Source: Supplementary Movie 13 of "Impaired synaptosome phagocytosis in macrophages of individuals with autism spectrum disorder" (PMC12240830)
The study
The authors grow macrophages from blood monocytes of adults with autism spectrum disorder or typical development (TD), feed them synaptosomes (isolated synaptic terminals) purified from human iPSC-derived neurons, and measure uptake. They also use siRNA to test the part played by the surface receptor CD209.

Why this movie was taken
It belongs to the knockdown experiment, in which M-CSF-induced macrophages from TD donors received CD209 siRNA, non-targeting siRNA or sham treatment on day 3 of culture and were collected on day 6 and replated. This is the sham-treated control from donor TD10. Single panel, phase contrast ("Ph" in the printed label), so no fluorescence is shown; the synaptosomes carry pHrodo Red, a dye that brightens in acidic compartments, recorded in the companion Texas Red film (Movie 14). 20x objective; 11 frames, 9 min apart, for 90 min, starting immediately after synaptosomes were added. Printed scale bar 10 µm.

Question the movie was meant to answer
How do sham-treated macrophages look and behave during the 90 min after synaptosomes are added, as a comparison for the siRNA-treated cells?

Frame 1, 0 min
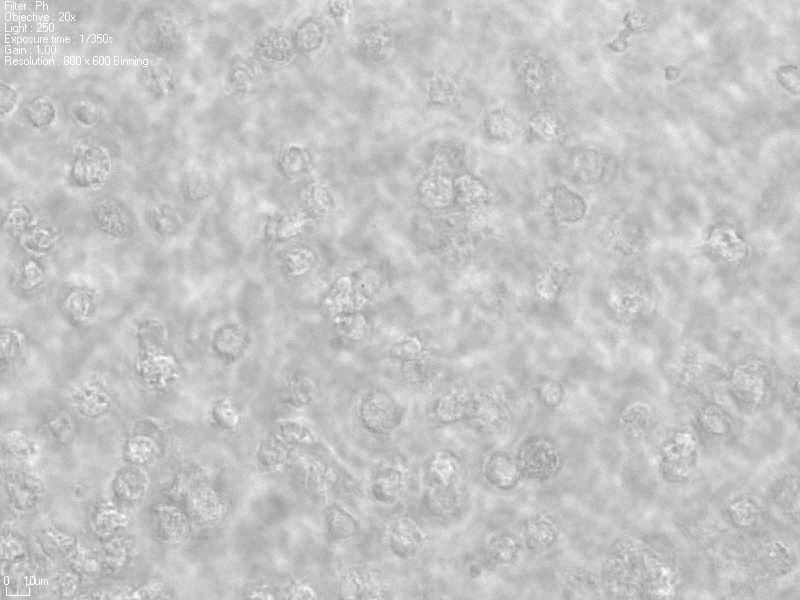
These human macrophages, matured from blood monocytes under M-CSF, are professional phagocytes that have just been offered pinched-off synaptic terminals. In macrophages generally, surface receptors bind such a target, actin drives membrane around it, and the resulting phagosome fuses with lysosomes and acidifies, the step pHrodo reports in the companion film. CD209 is a C-type lectin that recognises mannose- and fucose-bearing glycans, so it could plausibly help capture synaptosomes. The siRNA arms test that role; these sham-treated cells received no CD209 siRNA, so they should show the donor's baseline behaviour after the handling.

At the start, the macrophages are mostly compact and round, about 15 µm across, lying singly or in small groups, with few obvious protrusions. This suggests they are incompletely spread after being collected and replated, though macrophages also vary in shape at rest. Their coarse, granular interiors fit a cytoplasm rich in vesicles and lysosomes, and some cells appear flatter and fainter than their refractile neighbours. One group in the close-up borders a long, thin edge that may be a spread lamella or process. Synaptosomes, typically around a micrometre or less, cannot be identified against the mottled background, so neither binding nor engulfment can be judged yet.

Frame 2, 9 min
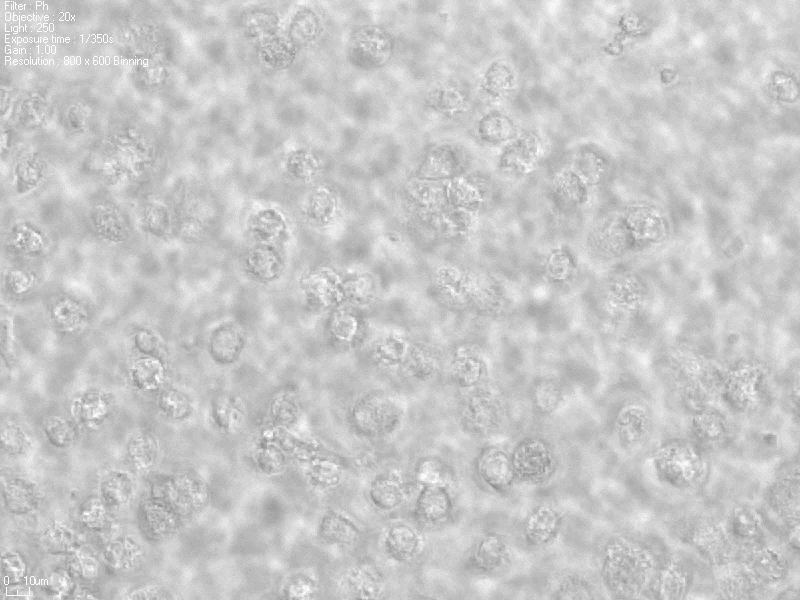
Some macrophages now shift position while others stay anchored, so adhesion appears uneven across the population. The isolated round cell and the large flat cell in the close-up, along with a touching pair nearby, barely move. Elsewhere, several cells end up about a cell diameter from their earlier places, and a new doublet stands where only a faint cell lay before. Because neighbours do not share one displacement, stage drift alone cannot explain this. Actin-driven crawling is possible, but nine minutes between frames is too long to follow every cell, and loosely attached cells may simply be rolling or settling.

The group bordered by the long thin edge has rearranged into an irregular chain of granular cells, and the edge is no longer distinct. The process may have retracted or been covered by neighbours, though sharper outlines elsewhere suggest a focus change too. Most cells remain rounded, with no general spreading, and synaptosome capture still cannot be resolved.

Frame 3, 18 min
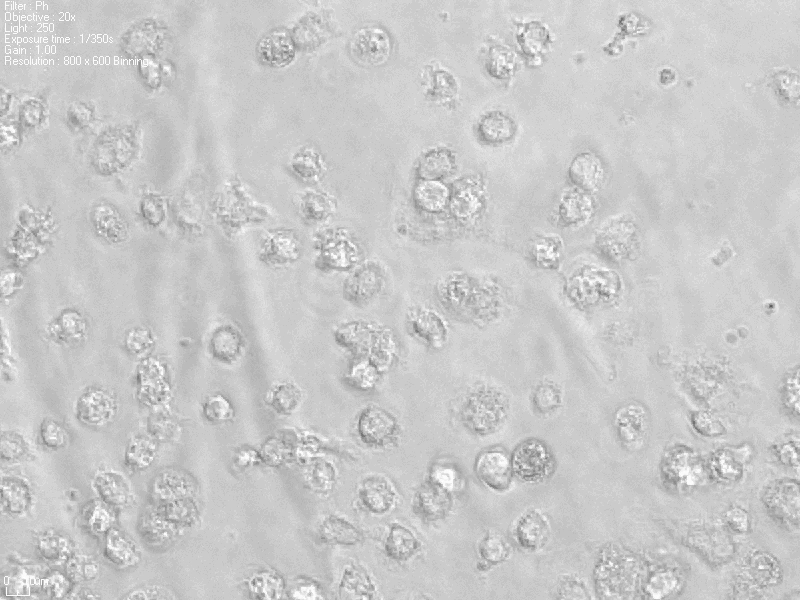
The macrophages are still rearranging, and some now look partly spread rather than simply round. Beneath a tight trio of cells lies a broad, thin, granular sheet, either a lamella or a flattened cell under its neighbours, and several cells have ragged margins consistent with actin-driven ruffling. The large flat cell in the close-up now looks smaller and darker-edged, so it may have pulled in its margin. Neighbours have regrouped into new clusters, while the isolated round cell and the touching pair stay put, supporting uneven adhesion. Cell-by-cell paths remain uncertain.

The mottled background has cleared, so some of this detail may have been hidden before. The non-targeting siRNA film has the same mottle in its first two frames, so it comes from the procedure and not from these cells; added material may have settled, but an optical change is equally possible. The clearing is not evidence of uptake. A thin process again extends from the chain of cells, so its apparent loss at 9 min was more likely blur than retraction. Synaptosome binding or engulfment still cannot be identified.

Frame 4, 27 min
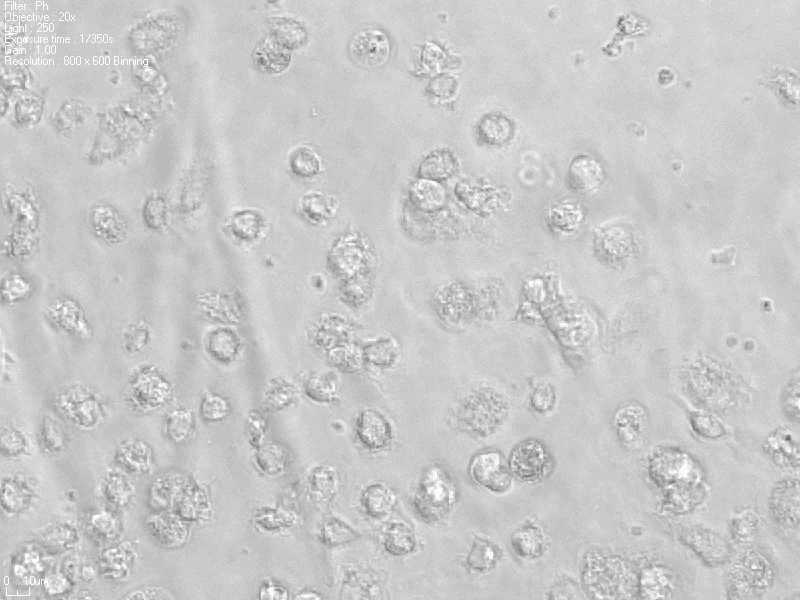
The macrophages are now changing shape as well as position, which points to active actin-driven adhesion and crawling more than passive rolling. In the close-up, a large granular cell now lies about 20 µm from its earlier place, roughly 2 µm/min if it is the same cell, with an angular neighbour against it and a short, blunt extension ahead. The long streak that pointed away from it at 18 min resembles the soft, fixed streaks elsewhere in the background, so it is better read as a mark on the dish than as a protrusion the body followed. The trio has also loosened, its right-hand cell becoming irregular and flatter, and a few cells elsewhere have pointed ends or corners, suggesting new points of attachment.

Spreading remains patchy. The large dark-edged cell and the touching pair hold their places. The brighter member of the pair now shows a rounded body about 10 µm wide beside its partner; it could be a bulge of the cortex or a small cell lying against it. The background stays clear, and no synaptosome capture can be identified, so this motility cannot be attributed to the synaptosomes.

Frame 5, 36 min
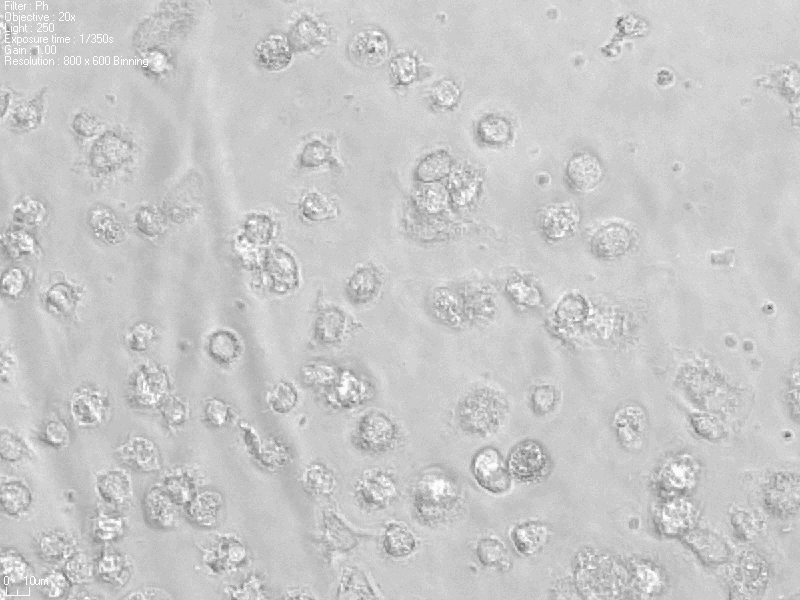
The macrophages are now adhering and polarising more clearly, with several sending out lamellae or processes while their neighbours regroup. A previously round single cell has become angular with pointed corners, a triangular cell now trails a long curved process toward a round neighbour, and a cell beside the touching pair has gained a broad, thin skirt. Rolling would not produce these shapes, so actin-driven protrusion anchored by new adhesions is the likelier cause. In the close-up, a clump of overlapping cells has opened into three distinct bodies, and a narrow granular body has merged in outline with its neighbour, either as a tail or as a cell in contact. The smooth round cell stays put.

Clusters are dynamic: the trio that loosened by 27 min is compact again, so that separation was temporary. The small rounded body on the paired cell is still there, tucked within a longer common outline. Blebs typically expand in 10–30 s and retract within 1–2 min (PMC4632591), so one seen in two frames nine minutes apart is unlikely to be a single bleb; a small attached cell or lasting bulge fits better. No synaptosome uptake can be identified, and the spreading may simply be recovery from replating.

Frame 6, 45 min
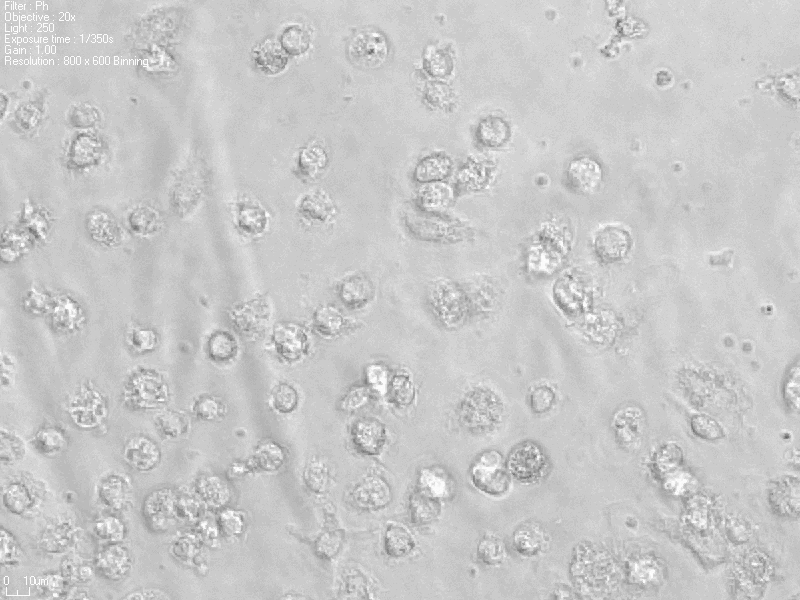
The macrophages keep exchanging neighbours, and their spreading proves reversible. The triangular cell with the long curved process now has a rounder body with only thin extensions, which fits actomyosin pulling in protrusions whose adhesions failed. The narrow granular body beside its neighbour is now a bright end knob joined to a rounded cell by a beaded neck. The two together span about the same length as before, so the narrow part has swung and changed shape more than it has been drawn in; it may be a tail or a small tethered cell. The overlapping pair in the close-up has opened into three bodies, one tapered at both ends. An upper cluster has broken up, leaving one cell in its place, while the group at the lower left of the close-up has gained members, so contacts look temporary rather than fixed junctions.

The sheet beneath the trio now has its own spindle-shaped outline, so it is a separate flattened cell. Likewise, the skirted cell now looks like two overlapping cells. The smooth round cell and the touching pair stay anchored, and synaptosome uptake remains unresolvable in phase contrast.

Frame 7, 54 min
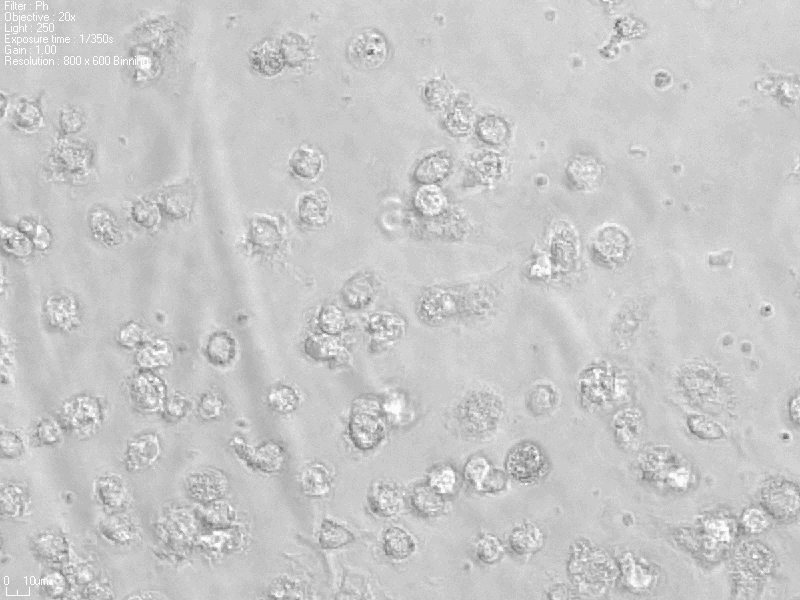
The macrophages keep crawling, protruding and trading neighbours, with no sign of settling into a stationary monolayer. In the close-up, a ragged cell and a bright granular cell leave their places while a tight group forms about a cell diameter away, consistent with actin-driven crawling at roughly 2 µm/min, though identities are uncertain. The cell that had rounded up with thin extensions is now sharply triangular, so protrusion probably alternates with contraction as adhesions form and fail. The beaded appendage is now a thicker, curved arm beside its cell, so it is mobile but stays attached; a tail and a small tethered cell remain possible.

The touching pair's darker member holds, while its brighter member has drawn aside enough for the small rounded body to stand out as a separate, greyer outline between them. That favours a small cell or cell fragment over a bulge of cortex. A blurred bright cell in the opened clump, next to the large dark-edged cell, probably sits above the focal plane, loosely attached. The smooth round and large dark-edged cells stay anchored. Synaptosome capture remains unresolved.

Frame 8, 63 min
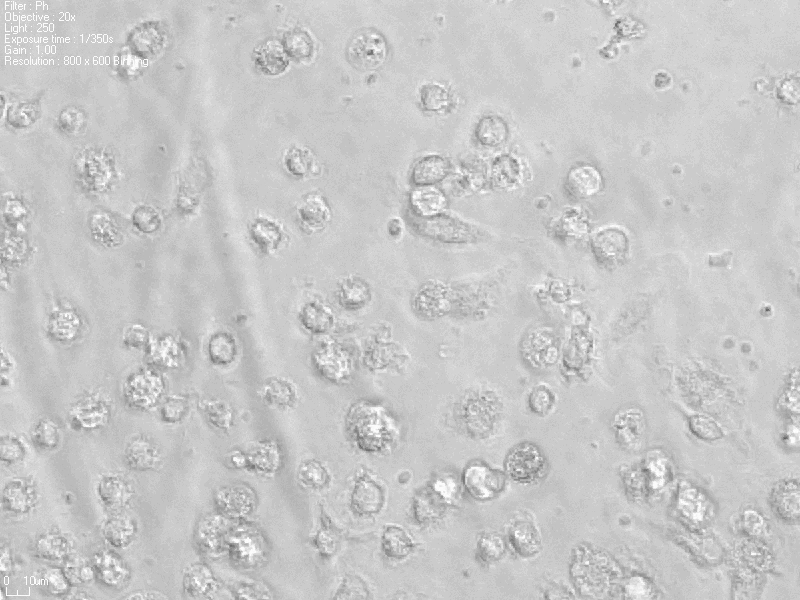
The macrophages keep cycling between protrusion and contraction, and contacts still form and break. In the close-up, the overlapping pair in the opened clump separates, while its right-hand neighbour becomes fainter and ragged, as if spreading. The blurred bright cell now shares one large outline with the anchored dark-edged cell and the cell overlapping it. It has probably settled or crawled onto them; fusion or engulfment cannot be inferred.

The sharply triangular cell is no longer there, and a narrow body with thin processes lies nearby, plausibly the same cell contracted and trailing adhesions. The curved arm again appears as a compact bright knob close to its cell; a drawn-in tail and a small tethered cell look alike here. The spindle-shaped cell beneath the trio is smoother and more tapered, supporting a polarised separate cell.

The paired cell and the small body beside it are pressed together again, although the boundary between them is still visible. The smooth round cell and a broad, granular flat cell near the pair stay anchored. Synaptosome uptake remains unresolved in phase contrast.

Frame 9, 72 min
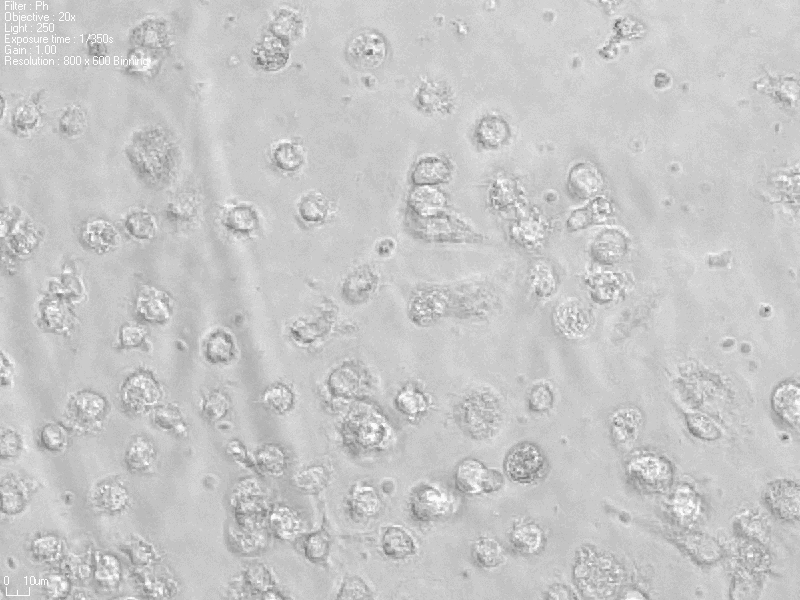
The macrophages are still crawling and exchanging contacts at 72 min, with no slowdown evident: about half of them hold their places over this interval, as in earlier ones. In the close-up, the large shared outline, about 24 µm across, stays together with a bright centre. A broad cell now touches it from above and a small ragged cell lies alongside. These two were probably members of the four-cell group above, which now keeps only an oval cell and a ragged, curved one. The overlapping cells have therefore gained neighbours without visibly separating, and phase contrast cannot say whether they are stacked or joined.

The bright knob is now set apart from its neighbour by a narrow, dark strand, which fits an extended tail or a small cell held by a thin adhesion. The spindle-shaped cell beneath the trio has shortened into a wedge, suggesting contraction, and the small body beside the brighter paired cell stands out again.

Elsewhere, a broad, flat cell lies beside the vacated place of a compact one; it may have moved and spread. The granular flat cell near the touching pair stays anchored. Synaptosome uptake remains unresolved.

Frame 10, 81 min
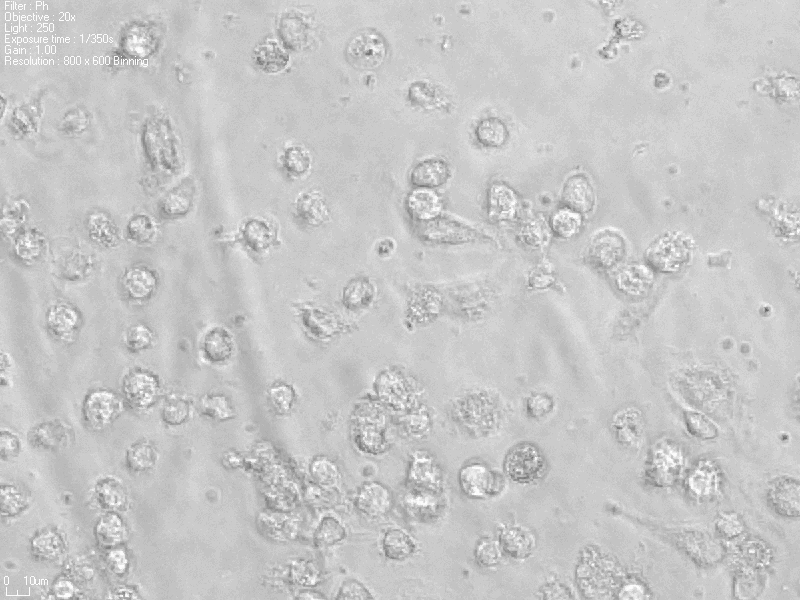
The macrophages are still crawling and re-polarising at 81 min. In the close-up, the two granular cells below a round cell give way to two on its right, while the round cell stays put. They are probably the same two: in the companion pHrodo film one of the cells is bright and the other has no detectable signal, at both times. Each has moved about 31 µm, or 3.5 µm/min, in nearly the same direction, so a cell that has taken up synaptosomes and one without signal can crawl equally fast. The lower one now meets a thin, flat cell that was already spread there at 72 min, so it has run up against or onto a separate neighbour.

Elsewhere, a broad, rounded flat cell has become elongated, as if polarising, and the wedge beneath the trio has regained a long, pointed tail, so its contraction was temporary. The small ragged cell has joined the broad pair in a tight trio. The small body beside the paired cell is pressed closer to it. The granular flat cell and its dark round neighbour stay anchored, but the neighbour's interior is frozen down to individual granules, which suggests a dead or inert cell and not a firmly adherent active one. Phase contrast alone still shows no identifiable synaptosome uptake.

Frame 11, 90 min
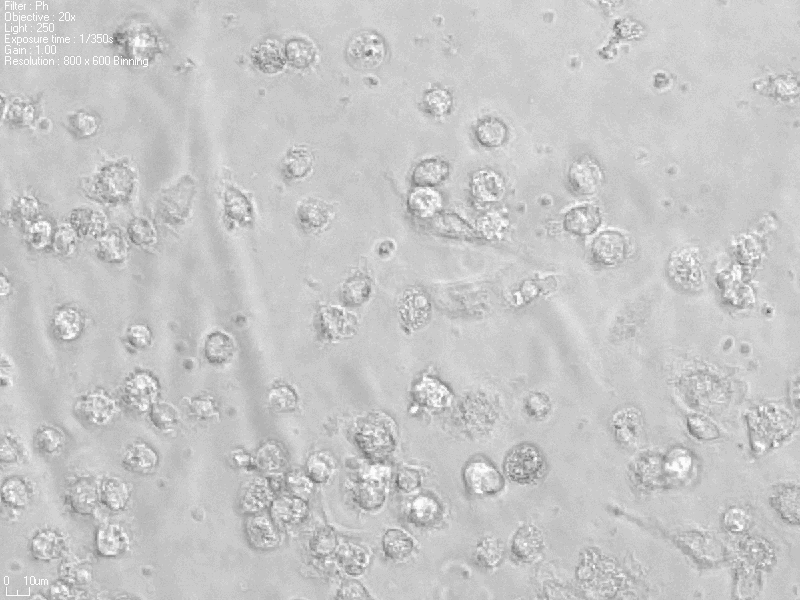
The macrophages are still crawling, re-polarising and changing partners at 90 min, so this sham baseline ends without a stable monolayer. In the close-up, the two granular cells leave the anchored round cell and an oval cell now touches it. The one without pHrodo signal in the companion film now lies about 24 µm farther on, and the bright one has probably joined the newly formed cluster beyond it. The thin flat cell stays behind in place, so they contacted or crossed it without carrying it along.

Nearby, a cell now has pointed corners, suggesting contraction between a few adhesions. An elongated cell contains or carries bright bodies several micrometres wide, probably vacuoles or attached debris; they are too large to be called single synaptosomes. In the companion film its pHrodo signal spreads through the body and is not confined to them. The trio with the small ragged cell has broken up, and the small body beside the paired cell now lies almost within its outline.

The granular flat cell and its dark round neighbour remain anchored. Phase contrast shows persistent, uneven motility but cannot reveal uptake or link this behaviour to synaptosomes; the pHrodo film must supply the uptake comparison.

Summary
Macrophages capture targets with surface receptors, engulf them by actin-driven membrane extension, and acidify the resulting phagosome. This film shows the cells' shape and movement but not those uptake steps. At 0 min, these sham-treated macrophages are mostly compact, round and granular, probably still incompletely spread after replating. By 9 min some have shifted while others hold their places. From 27 to 36 min, pointed corners, processes and flattened margins suggest active adhesion and crawling. Spreading stays patchy and often reverses: at 45 min a triangular cell has rounded up, and the spindle-shaped cell beneath the trio becomes a wedge by 72 min, then regains a long tail by 81 min. From 18 min on, about half the cells are found in place from one frame to the next, with no trend towards settling. Others crawl at about 2–3.5 µm/min, although nine-minute gaps leave many identities uncertain. Actomyosin protrusion and contraction probably drive this cycle, but neither was labelled.

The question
This movie answers the question partly. After synaptosome addition, sham-treated macrophages remain mostly rounded and granular, with a minority flat or elongated. They crawl unevenly, extend and withdraw processes, and exchange neighbours without forming a stable monolayer. There is no obvious widespread detachment or lysis, though a few cells look inert and viability was not measured. The hazy first two frames are a poor reference for early spreading. Uptake is not visible here, but the companion pHrodo film of the same field shows almost no signal at 0 min, about 11 clearly bright objects by 18 min and about 40 by 45 min, so these cells acidify synaptosomes while they move. As a comparison, cells are similarly mobile in the non-targeting film (about 37% found in place between 18 and 45 min, against 28% here) and much more static in the CD209-siRNA film (76%). That is one field per arm, so it is a lead and not a demonstrated CD209 effect on motility; without a no-synaptosome film the motility cannot be attributed to the synaptosomes either.

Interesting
Anchored macrophages are not one kind of cell. The granular flat cell near the touching pair keeps changing internally and becomes one of the brightest cells in the pHrodo film, as does the spindle-shaped cell beneath the trio. The dark member of the pair keeps a frozen interior and shows no pHrodo, so it is probably dead or inert, with moderate confidence. Among moving cells, one bright and one signal-free cell crawl about 31 µm in nine minutes. Motility alone therefore does not predict uptake in these examples; viability dyes and tracked single-cell pHrodo across many fields would test this.

A rounded body about 10 µm wide stays beside the brighter paired cell from 27 to 81 min and lies almost within its outline at 90 min. This is far longer than a typical bleb's 1–2 min retraction (PMC4632591). A small cell or fragment pressed against it, possibly being engulfed, is likelier, with low to moderate confidence. Membrane and actin labels in z-stacks could separate these.

An elongated cell carries bright bodies several micrometres wide at 90 min. They could be vacuoles, macropinosomes or attached debris; I have low confidence in any one. Its pHrodo signal is spread through the cell and not confined to them. Dextran and lysosomal labels at higher resolution would test whether they are internal and acidic.

